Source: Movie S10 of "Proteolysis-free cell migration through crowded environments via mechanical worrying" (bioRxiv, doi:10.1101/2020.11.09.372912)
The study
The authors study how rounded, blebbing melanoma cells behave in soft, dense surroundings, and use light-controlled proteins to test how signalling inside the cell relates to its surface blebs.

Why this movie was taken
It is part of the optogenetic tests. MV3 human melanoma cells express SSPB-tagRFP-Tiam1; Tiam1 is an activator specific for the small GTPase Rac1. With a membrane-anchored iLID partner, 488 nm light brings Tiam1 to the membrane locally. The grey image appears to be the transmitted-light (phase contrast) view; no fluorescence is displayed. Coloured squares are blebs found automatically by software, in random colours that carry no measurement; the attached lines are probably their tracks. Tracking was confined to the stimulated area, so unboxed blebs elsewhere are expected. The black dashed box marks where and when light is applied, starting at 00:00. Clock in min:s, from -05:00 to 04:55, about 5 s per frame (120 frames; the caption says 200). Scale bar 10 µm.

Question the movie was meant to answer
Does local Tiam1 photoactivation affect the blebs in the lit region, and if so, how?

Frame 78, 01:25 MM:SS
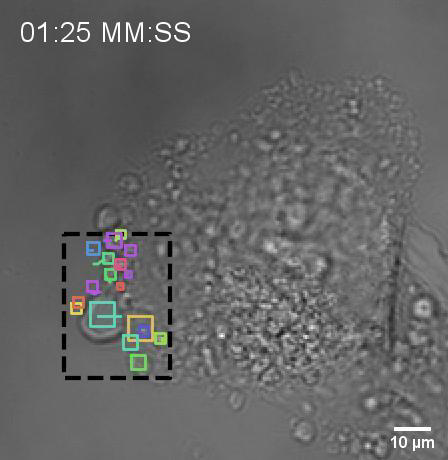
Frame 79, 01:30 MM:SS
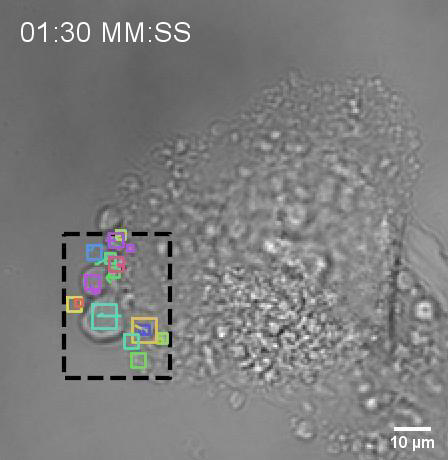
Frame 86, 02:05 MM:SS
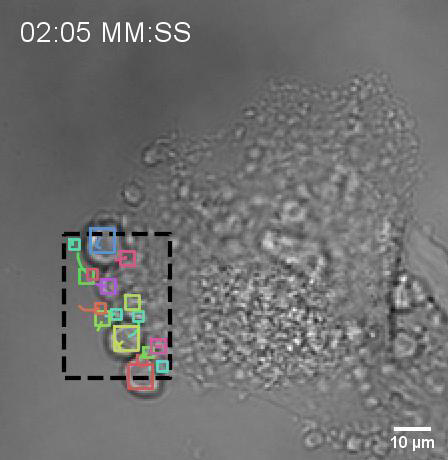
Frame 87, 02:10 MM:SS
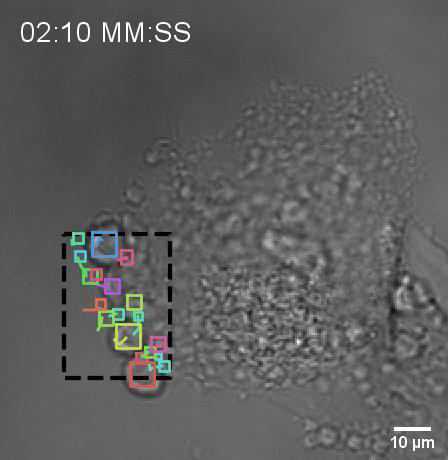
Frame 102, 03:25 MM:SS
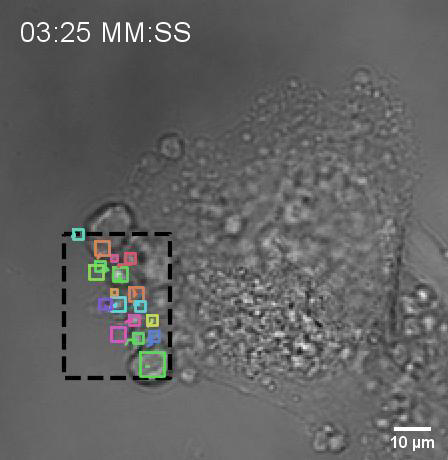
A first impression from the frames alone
Light on a Rac1 activator gives fewer-fold change in bleb number than in bleb size, with no flat lamellipodium. Seen: before light, bulges here are a few micrometres wide (up to about 7 µm just beside the zone). From 01:25, rounded blebs about 10-12 µm wide recur until 04:55. No broad flat sheet is evident. Known: active Rac1 usually drives Arp2/3 branched actin and lamellipodia, and can oppose contractility, so suppression of blebs would be the simple prediction. Inference: in this cell, local Rac1 activation probably enlarges blebs, perhaps by loosening or remodelling the cortex over a wider patch before it detaches. Detections are inflated by false and duplicate boxes, so bleb area is the more telling readout. Blebbing was already rising before light.

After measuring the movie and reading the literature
Light-activated Rac1 makes lit blebs bigger
In one melanoma cell, after light recruits a Rac1 activator to one edge, the largest rounded bulges there become clearly wider while the number of detected bulges rises much less, an increase in bleb size that the source paper itself reports across many cells.

Rounded melanoma cells push out blebs, pressure-driven bulges of membrane. Rac1 is best known for flat, actin-driven sheets, so light that recruits its activator Tiam1 might be expected to suppress blebs. In this cell they become larger.

This movie has no control, no inhibitor and no light-off period, so it cannot establish cause by itself. What is seen, in one cell, is that 0 of 60 frames before light and 34 of 44 frames from 80 s after it contain a box wider than 5 um in the lit zone. Linked over time, all 18 wide events start after light onset, though a few last one frame and may be false. Mean box area rises 1.6-fold and the largest per 30 s 3.4-fold, while boxes per frame rise 1.3-fold. The median box does not change and wide boxes nearly vanish at 145-195 s, so the effect lies in a recurrent set of large blebs. Their rims measure 9.7-15.1 um; before light one zone bleb measured 5.4-6.5 um and blebs just above it 6.5-7.6 um.

Two details need narrowing. Inside the zone nothing was rising before light, but beside it larger blebs had appeared, and a 9.2 um bulge formed just outside the box later. 'No lamellipodium' means no sheet visible in transmitted light; a fold-like ridge appears at 35-75 s.

A second movie agrees. In one fibroblast with photoactivatable Rac1, the widest bleb interior in the lit sector goes from 3.0 to 5.5 um and back to 3.8 um after light, with two unlit sectors near 3 um. A first segmentation gave the opposite result but visibly broke up the lit blebs.

The finding is the paper's own. Fig. 4K shows this cell; Fig. 4L gives about +38% area in 21 regions of 12 cells against about zero in 19 regions of 7 cells where tagRFP without Tiam1 is recruited. That control answers the reader's main refutation test. The paper attributes growth to Arp2/3 actin assembly. The reader's loosened cortex is untested here and not excluded. Only the number-versus-size comparison, for one cell, is left as new.

In other work, Rac1 activation at the tip of a confined leader bleb shortens it (PMC13364714), so context matters.

One lead remains. On one of three unlit margins small blebs thin out after light; the others do so weakly or began earlier. It could be competition for pressure or membrane, but it is a lead, not a result.

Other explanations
1. Reader's mechanism, Rac1 loosens the cortex so a wider patch detaches: about 25% as main cause. No cortex marker here, so untested. Against: Arp3 rises and CK666 shrinks blebs; not exclusive.
2. Light or membrane recruitment alone: about 5%. The paper's recruitment control is flat (19 regions/7 cells, Fig. 4L); this cell has no control of its own.
3. Spontaneous growth: 5-10% for this cell. For: 6.5-7.6 um blebs beside the zone before light, a 9.2 um bulge outside the box after, and only one onset. Against: 0/60 vs 34/44 frames and no trend in the zone.
4. Focus or brightness artefact: under 5%. Interior texture is constant (13.5 vs 13.4). Brightness jumps and out-of-focus dorsal rings at 225-240 and 290-295 s do occur.
5. A minority of rounded forms are ruffles or macropinosomes: about 15%. Ridge at 35-75 s and bright rings; no marker.

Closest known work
Nearest: source preprint 10.1101/2020.11.09.372912 (opened, passages, Methods, Fig. 4): same cell, same conclusion on size. Left as new: only the number-versus-size comparison for this one cell. Published version PMC11421976: tried, not in the open collection, not read.
PMC13364714 (opened, passages): PA-Rac1 at the tip of confined leader blebs shortens them (15 PA-Rac1 and 18 control blebs); opposite direction, but a stable leader bleb under confinement.
PMC13279283 (opened, passages): local Rac by opto-PI3K or Opto-TIAM1 activates Rho at the opposite side of HL-60 cells; bears on distal effects, not on local bleb size.
PMC7028084 (abstract only): partial Arp2/3 loss triggers blebbing in T cells; loss of function.

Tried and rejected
Transient bleb loss at 25-55 s: probably lost tracks. Pre-light rise inside the zone: no trend. Lamellipodium as first response: ridge but no sheet, not decidable. Expansion speed from single-line rim tracking: too noisy. Same blob detector on unlit margins for size: uninformative, it sits at its maximum scale in nearly all frames before and after; only its counts are used. Movie 9 compartment areas: failed, lit blebs fragmented, replaced by inscribed width with the circle masked in every frame. Filled-in frames are patchy where boxes crowd.

